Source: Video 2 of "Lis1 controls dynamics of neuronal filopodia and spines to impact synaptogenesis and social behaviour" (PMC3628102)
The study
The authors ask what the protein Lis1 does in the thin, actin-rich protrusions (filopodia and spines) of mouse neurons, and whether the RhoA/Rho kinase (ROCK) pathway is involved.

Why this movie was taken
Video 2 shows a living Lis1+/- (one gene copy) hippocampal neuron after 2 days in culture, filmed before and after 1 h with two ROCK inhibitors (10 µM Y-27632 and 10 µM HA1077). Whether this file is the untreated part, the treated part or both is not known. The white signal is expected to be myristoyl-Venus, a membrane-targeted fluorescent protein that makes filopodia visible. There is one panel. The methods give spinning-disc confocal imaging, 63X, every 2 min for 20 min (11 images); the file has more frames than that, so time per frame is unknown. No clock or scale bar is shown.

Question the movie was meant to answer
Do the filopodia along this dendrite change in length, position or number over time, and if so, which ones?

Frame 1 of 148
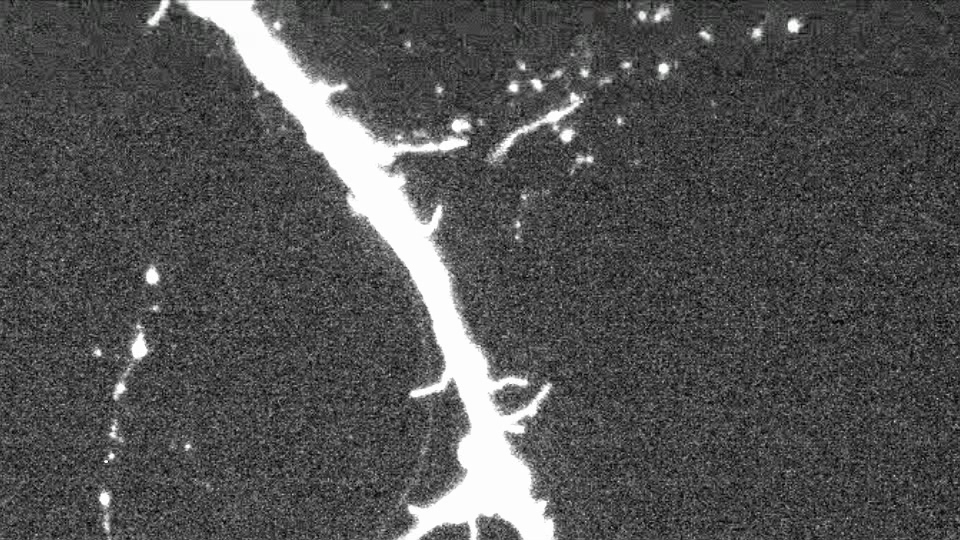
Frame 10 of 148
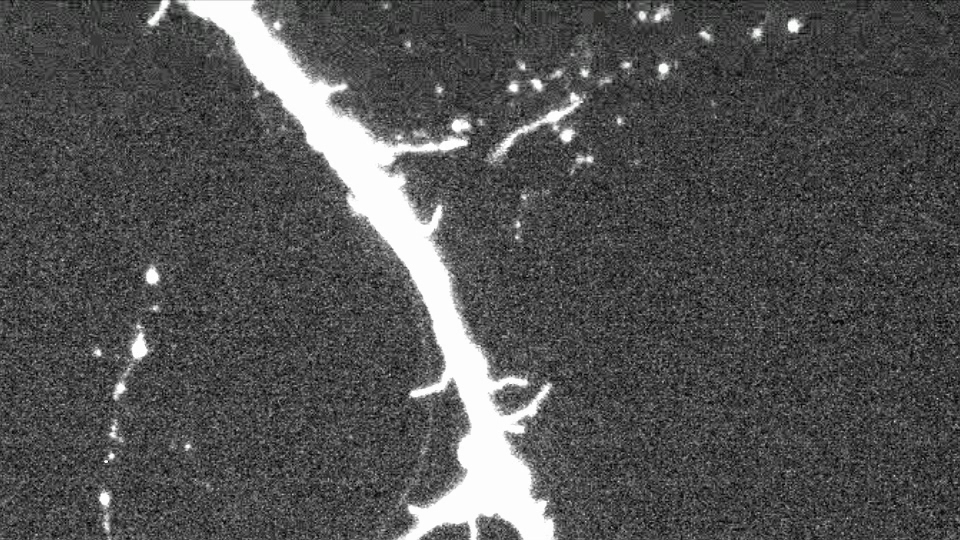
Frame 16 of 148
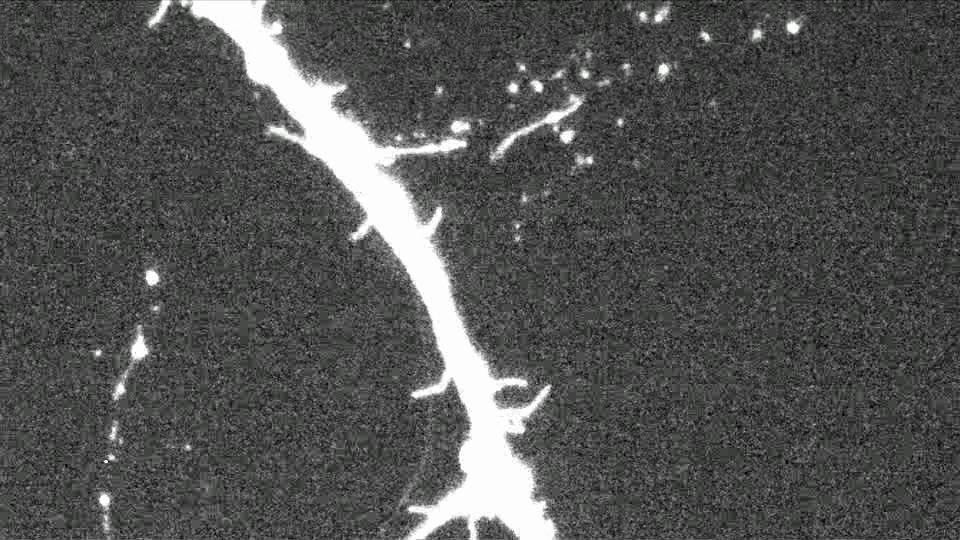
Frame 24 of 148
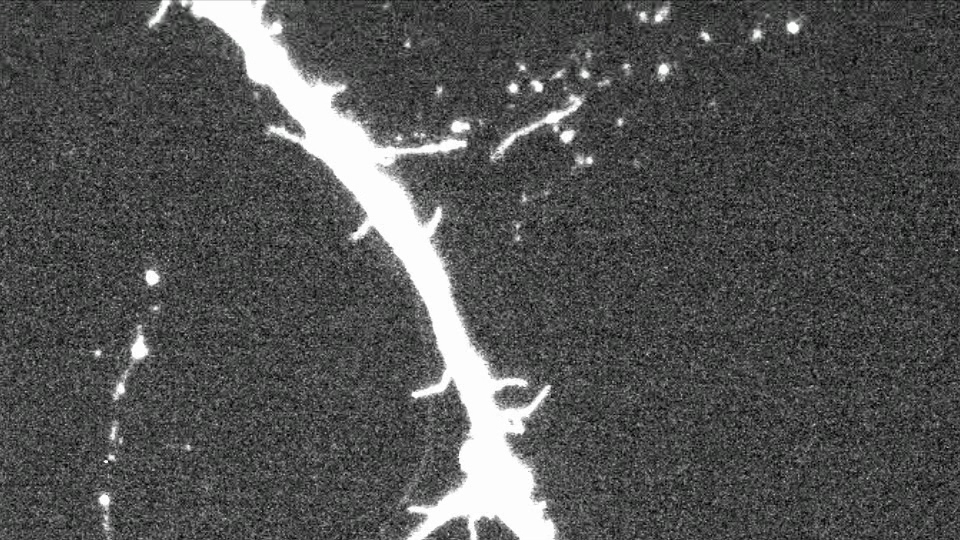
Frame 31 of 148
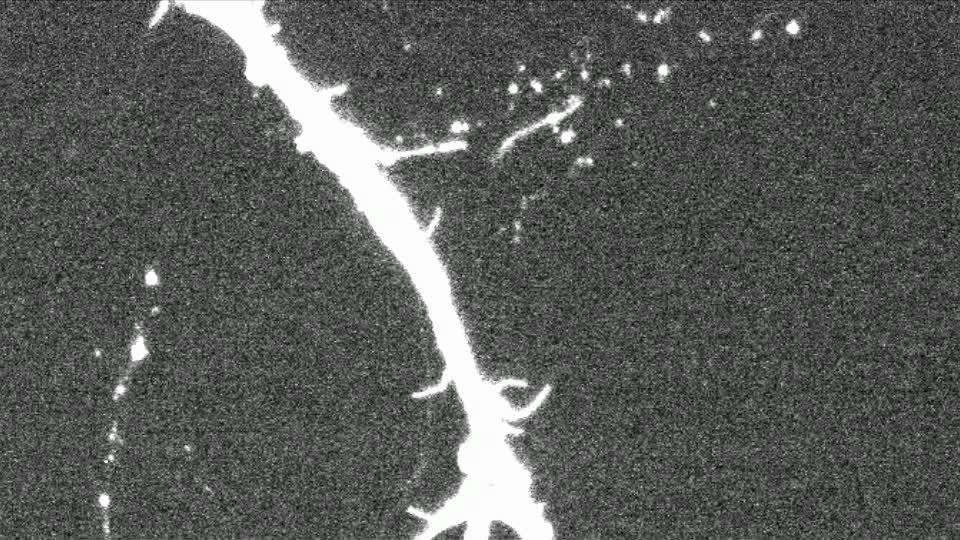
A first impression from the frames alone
Filopodial tips stay in place while bases and shaft membrane remodel. Seen: across ten recorded images the tips of the persistent filopodia return to nearly the same places. Their bases widen, narrow or draw back, and the hooked one swells past its old tip and comes back to it. Established: a free filopodium balancing tip assembly against rearward flow would usually drift or swing a little. Inference: the tips are held by adhesion, so much of the change in exposed length may come from the base. Counting length alone would then mistake base withdrawal for tip growth.

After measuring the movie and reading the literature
Filopodium tips stay put; one base withdraws
On one mouse neuron, six of nine thin protrusions kept their tips within a quarter of a micrometre throughout one film, and one of these became longer only because the membrane at its base drew back.

The tests that would prove tip adhesion, a marker or a detachment, cannot be run on these files, so the cause stays inferred.

The movie is ten images, each held about fifteen frames. Another file, sd6, shows the same dendrite among the same static spots. Fig 2H-I matches the pair, so this is probably the untreated Lis1+/- neuron and sd6 the same cell after ROCK inhibitors.

After drift correction, six of nine persistent tips stay within about 3 px, roughly 0.15 µm. Three move: the short pointed one swells out and returns, the top-left one shoots out and returns, and the upper one lengthens at the end. In sd6 five of nine stay within 5 px. The median places of all nine agree between the movies within about 0.1 µm. These protrusions were chosen because they persist, which favours still tips.

The claim about bases is narrower. Of six usable bases, one withdraws for good: the bottom-left process gains about 1.7 µm of exposed length, mostly by the third image, while its tip stays within half a pixel at two of three thresholds. A length measurement would call this growth. Two bases widen for one image, and three depend on the threshold in a saturated display. Fig 2H, shown darker, resolves bases that the movie hides. The largest length changes are tip events, so base movement does not explain most of them.

Comparing the movies adds one case. The longest protrusion ends at the same spot in both but joins the dendrite roughly 3 µm away, like a line swung about its end. The change was not filmed, and a new filopodium reaching the same spot is possible.

In another, probably Lis1+/-, neuron five of eleven tips stay within 5 px; in a probably wild-type one three of nine do, and six roam. That fits the paper, which reports superimposed tip marks in mutants. Still tips are therefore largely the published result. Separating tip from base is not in the parts read; motility there was computed from length.

Attachment is the simplest reading of a tip that stays while its rear withdraws and of overshoots that return, but quiet filopodia or membrane left on the dish remain possible. Anchored tips with moving rears are known for axons, and lasting dendritic contacts are known too. This is a modest new case from one dendrite, and a caution for length-based motility.

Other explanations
1. Quiet filopodia with no special tip attachment (about 25%). For: the source paper reports low motility and superimposed tip marks in Lis1+/- neurons; in sd3 most tips roam. Against: P7's tip stayed while its base withdrew, and tips that overshoot come back; both are few cases.

2. Retraction fibres or membrane left on the dish rather than live filopodia (about 10%). For: dotted static membrane near and beyond P2's tip, faint spots along its old path afterwards, though similar spots were there before. Against: P1, P3, P4 and P9 extend and retract. It is itself a form of attachment and cannot be excluded for P2 and P7.

3. Display, focus or saturation (about 5% for P7; likely for much of P4, P5 and P6). For: saturation, background varying 67-84, threshold dependence. Against for P7: withdrawal at three thresholds, visible in the images.

4. For P2: a new filopodium reaching the old spot, or the strand zipping along the shaft. Not filmed; cannot be separated.

5. Drift or splicing. Rejected: both spot regions agree, and the two movies align by one shift of (3.7, -30) px.

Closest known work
Nearest: PMC3628102, the source (opened). Same movie; still tips reported as low motility. Left as new: separating tip from base, i.e. one filmed base withdrawal (P7) and one re-rooted strand (P2).

PMC3049770 (opened, passages): dendritic filopodia that move less are more likely to make stable contacts. Tip and base not separated in the passages read.

PMC3788765 (opened, passages): ZO-1 at about 40% of dendritic filopodium tips; filopodium-filopodium contacts mostly last at least 1 h. No fixed-tip/moving-base measurement in the passages read.

PMC5561127 (opened, passages): axons lengthen as cell bodies move away from anchored tips; cites dendritic tip anchoring in C. elegans. Same principle at a much larger scale.

PMC9998662 (opened, passages): tip assembly against base-directed myosin contractility in dendritic filopodia. Background.

PMC6345628, PMC8456781, PMC6689027 (abstracts only): filopodial adhesions in other cells.

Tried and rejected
- Width-based base tracking of P2 (merging, clipped path) and P9 (frame edge): unusable.
- Base changes of P4, P5 and P6: depend on threshold; not claimed.
- 'All tips stay': rejected; 3 of 9 move here.
- 'P7 withdraws steadily', as I first wrote: wrong; most happens by image 3.
- 'sd4 repeats it': narrowed; 5 of 11 tips within 5 px.
- High-threshold tip readings in the darker movie lose faint tips; re-measured with background subtracted.
- P3 in sd6 image 10 (59.8 px) hits the search limit; not used as a length.
- Movies were not compared in micrometres, for lack of scale in sd3 and sd4.

